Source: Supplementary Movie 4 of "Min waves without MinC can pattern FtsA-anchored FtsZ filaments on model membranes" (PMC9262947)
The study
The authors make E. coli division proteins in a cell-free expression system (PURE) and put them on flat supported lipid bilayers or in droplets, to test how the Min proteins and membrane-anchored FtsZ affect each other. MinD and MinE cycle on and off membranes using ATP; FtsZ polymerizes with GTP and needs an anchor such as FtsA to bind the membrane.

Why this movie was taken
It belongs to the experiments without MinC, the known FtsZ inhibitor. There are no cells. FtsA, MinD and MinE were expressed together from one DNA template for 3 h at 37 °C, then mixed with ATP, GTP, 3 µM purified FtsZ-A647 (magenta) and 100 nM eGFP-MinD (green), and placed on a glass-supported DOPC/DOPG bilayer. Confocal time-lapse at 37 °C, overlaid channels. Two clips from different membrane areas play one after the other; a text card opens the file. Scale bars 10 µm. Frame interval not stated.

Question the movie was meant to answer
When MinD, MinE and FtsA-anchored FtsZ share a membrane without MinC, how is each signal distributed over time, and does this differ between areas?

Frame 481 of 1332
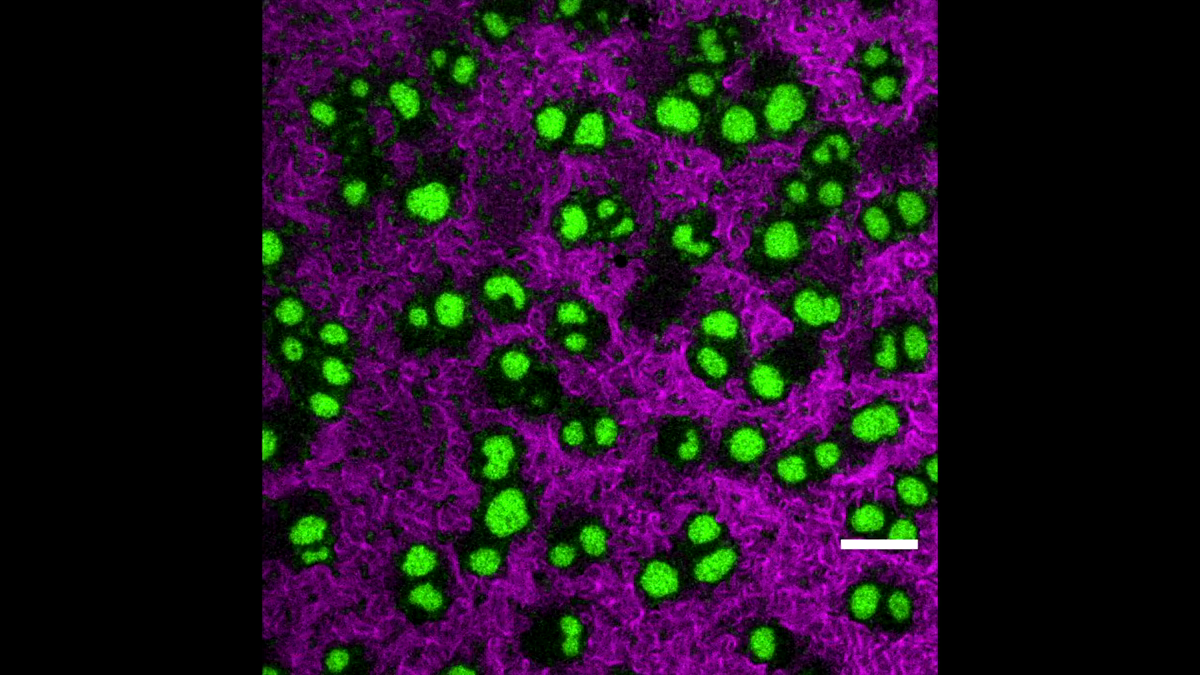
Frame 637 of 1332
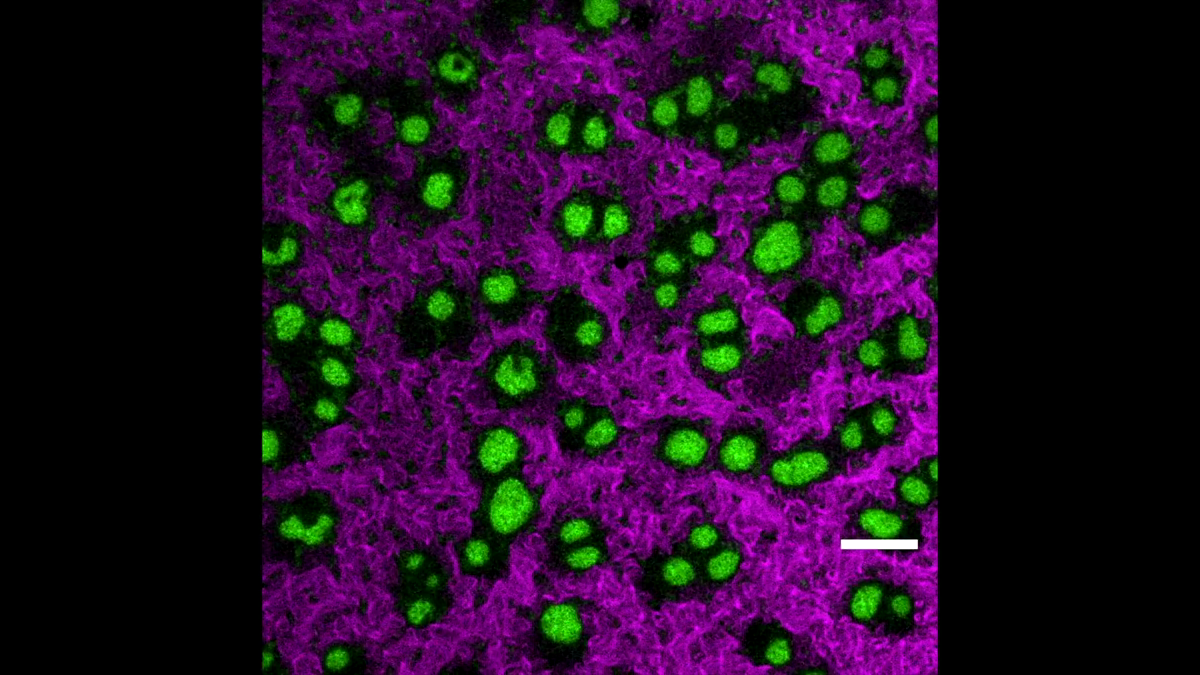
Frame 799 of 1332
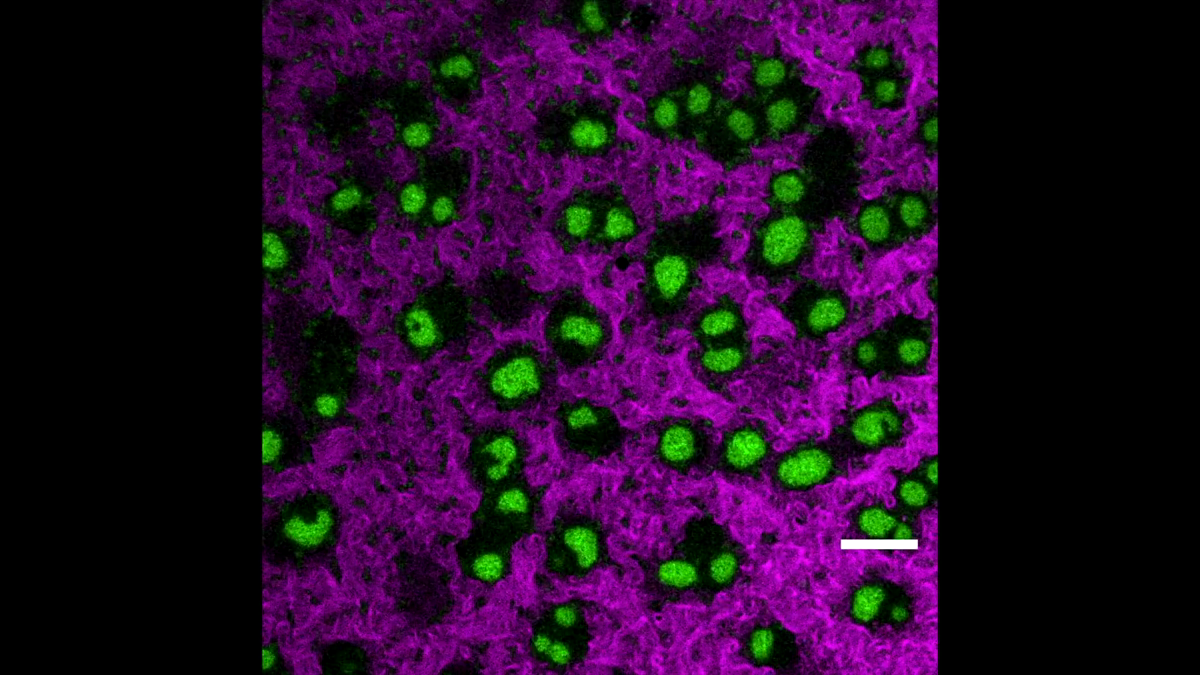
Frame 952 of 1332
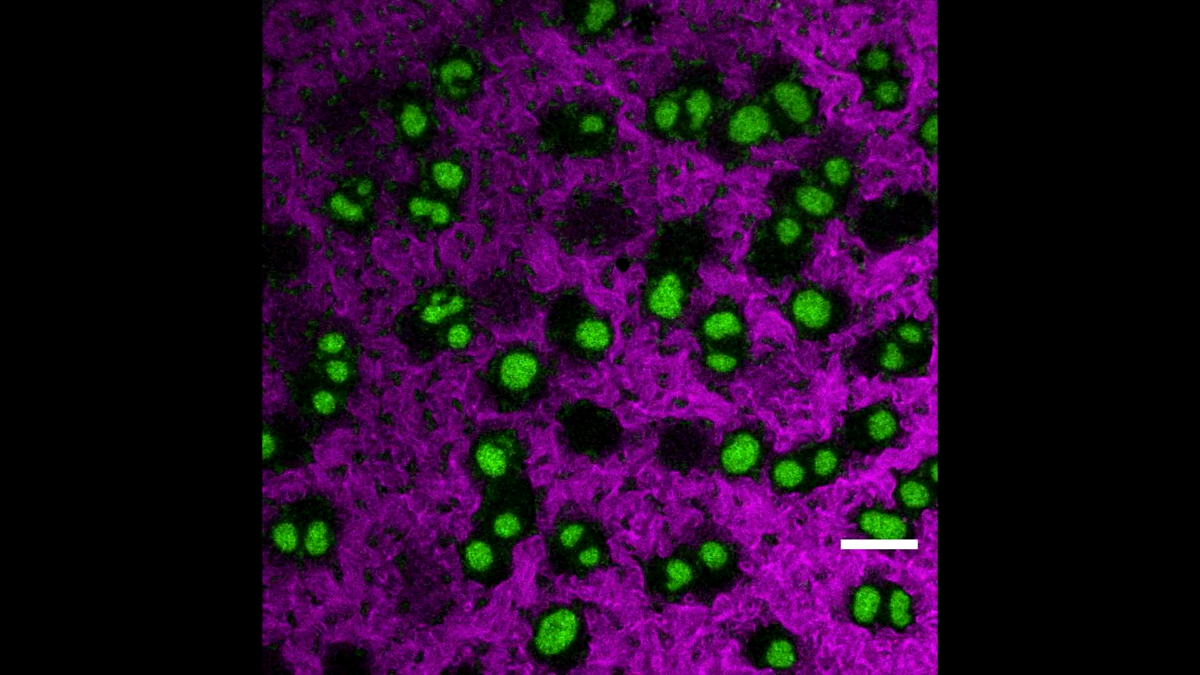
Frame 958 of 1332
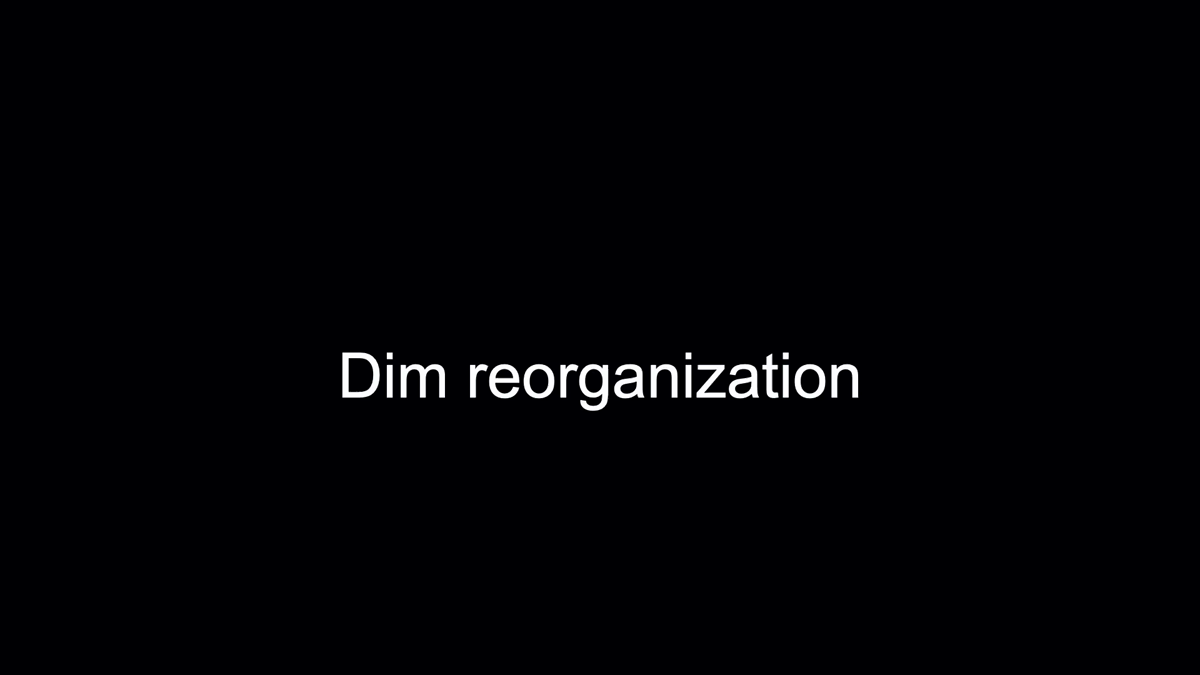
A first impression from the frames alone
One MinD pocket repeats the same split, one-sided loss and regrowth along a fixed axis. Seen: the pocket passes through the same geometry about every 176 frames. Two stacked islands (481, 656, 832) lose the lower one while the upper survives over an empty lower half (514, 691, 867). Only fragments remain (550, 726, 903), then one island (585, 761, 938), which splits into a stacked pair again (620, 797, 952). Both the split axis and the half that clears first repeat. Inference: something fixed carries the pattern through near-complete loss of MinD. Candidates are the pocket outline in the FtsZ mesh, leftover unlabelled MinE, or a lipid feature. In cells, Min patterns are known to read the shape of their container, so an FtsZ-walled pocket could act as a soft two-dimensional compartment. The notes describe the sequence but not its fixed axis and polarity. Coarse sampling could alias a faster rhythm, although the intermediate views at 637 and 952 fit the long cycle better.

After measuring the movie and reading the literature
One protein patch repeats its own shape cycle
On a flat artificial membrane, a patch of the bacterial protein MinD repeatedly splits, loses its lower half and regrows along nearly the same line, inside a hole in the FtsZ mesh that stays open through each short local gap in MinD; whether the hole steers the cycle is untested.

What cannot be tested here comes first: nothing in these movies reshapes the FtsZ mesh, bleaches MinD or labels MinE, and all counts come from one field of view. Cause is therefore inferred.

MinD and MinE usually sweep across a flat membrane as waves. In the second clip they instead pulse inside small holes in a mesh of FtsA-anchored FtsZ. The first reader picked one hole and said that it repeats the same shape changes. It does. Across 56 distinct images a MinD island elongates, splits into upper and lower halves, loses the lower half and regrows from a fragment, about 2.6 times. The pocket resembles itself after 20 images (correlation 0.88) and 40 (0.82), which 0 of 200 shuffles matched. The split line stays within about 82-93 degrees in three passes and is tilted in the first. The lower half goes first in 3 of 3 pair stages, but the upper area also nearly empties later in each cycle, so loss is not strictly one-sided. Recurrence is seen in 18 of 35 pockets, against 8.7 expected by shuffling.

The reader asked what carries the pattern through near-complete loss of MinD. There is no such loss: an island is present in 56 of 56 images, and a surviving island can pass on the rhythm. Axes that persist because the oscillation persists are known in shaped cells. Polarity is no rule: over 15 pockets, 35 of 49 losses fall on the majority side, with 34.7 expected.

The compartment idea remains open. The hole does outlast local MinD gaps: FtsZ stays near zero in the pocket's lower half until MinD returns, and one abandoned neighbour took about 15 images to half refill, while returning MinD is typically away for 6. A hole measured before a split lies within 30 degrees of that split in 21 of 27 episodes. But the previous split predicts just as well (12.8 against 12.2 degrees), the hole window was drawn around MinD itself, and FtsZ only weakly predicts where MinD returns once distance to MinD is counted.

The paper shows stills of what looks like this field as 'standing' waves (Fig. S4a) and gives a mean period. In what I read it does not analyse single pockets. Movies 1-3 show only travelling patterns in sampled frames. I judge this a real standing oscillation of a known kind in an unusual, self-made hole; that the hole steers it is plausible, but not shown.

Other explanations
R1. Self-sustained MinDE standing wave, with the hole only its shadow (about 35%). For: standing MinDE waves form on flat membranes without FtsZ (PMC8155659; PMC6823393); previous axis predicts as well as the hole, and FtsZ adds little beyond distance. Against: MinD enters low-FtsZ ground at matched distance, which shared history could also give.

R2. Fixed bilayer or lipid feature (about 10%). For: 3 of 3 pair-stage losses on the lower side here. Against: pooled over 15 pockets, one-sidedness is at chance (35 of 49, 34.7 expected, p=0.54), and the first lower island sat elsewhere. The detector is crude; a feature in this one pocket is not excluded.

R3. Leftover MinE as the memory (about 5%). MinE is unlabelled; untestable here.

R4. Aliasing, repeated frames, drift or display: excluded for the cycle. Colour bleed contaminates raw red under MinD; unmixed FtsZ goes slightly negative there, so FtsZ levels were judged with MinD off. The time-averaged hole test in a check used raw red; a check used unmixed FtsZ.

R5. Chance choice of a regular pocket: excluded for recurrence, not for polarity.

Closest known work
Nearest opened: PMC4923923 (passages). Shaped E. coli keep their Min axis for hours, and the transverse mode for at least 17 cycles. Same: axis persists because the oscillation persists. Differs: rigid cells, no FtsZ mesh. Left as new: the description of a repeating MinD shape cycle within an FtsZ hole that outlasts local MinD gaps.
PMC6117030 (passages): simulations; fixed symmetry axis, patches guide waves. Differs: imposed boundaries.
PMC8155659 (passages): standing waves on flat bilayers with a MinD mutant. Differs: mutant; no FtsZ-walled pockets in what I read.
PMC6823393 (passages): same laboratory; standing MinDE waves (47 s) and a stable FtsA-FtsZ network with dim waves. Differs: no MinD cycle in a hole in what I read.
PMC6158289 (passages): MinDE waves move membrane proteins as a barrier; the reverse, FtsZ limiting MinD, was not in what I read.
PMC4215534, PMC9177070: abstracts only.
No paper on MinDE cycling in an FtsZ-walled hole was found in open-access searches (a check and others).

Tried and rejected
Aliasing: rejected, all 56 images seen.
Hidden memory across complete MinD loss: not needed.
Strict one-sided loss: narrowed; the upper window also nearly empties once per cycle.
Polarity as a rule: not found, 35 of 49 against 34.7 expected.
Axis repeat as a rule: moderate. Successive episodes differ by a median of 13 deg, 52% within 20 deg against 22% for random axes, n=23; several pockets turn by more than 50 deg.
Hole better than previous axis as predictor: not found, 12.2 against 12.8 deg. 6 of 27 episodes miss by 30 deg or more.
Strong FtsZ effect on MinD return: not found once distance, prior duty and faint MinD are included.
In-phase FtsZ rise in the pocket: green bleed into red.
Order of wall shift and axis shift in the target: unresolved.

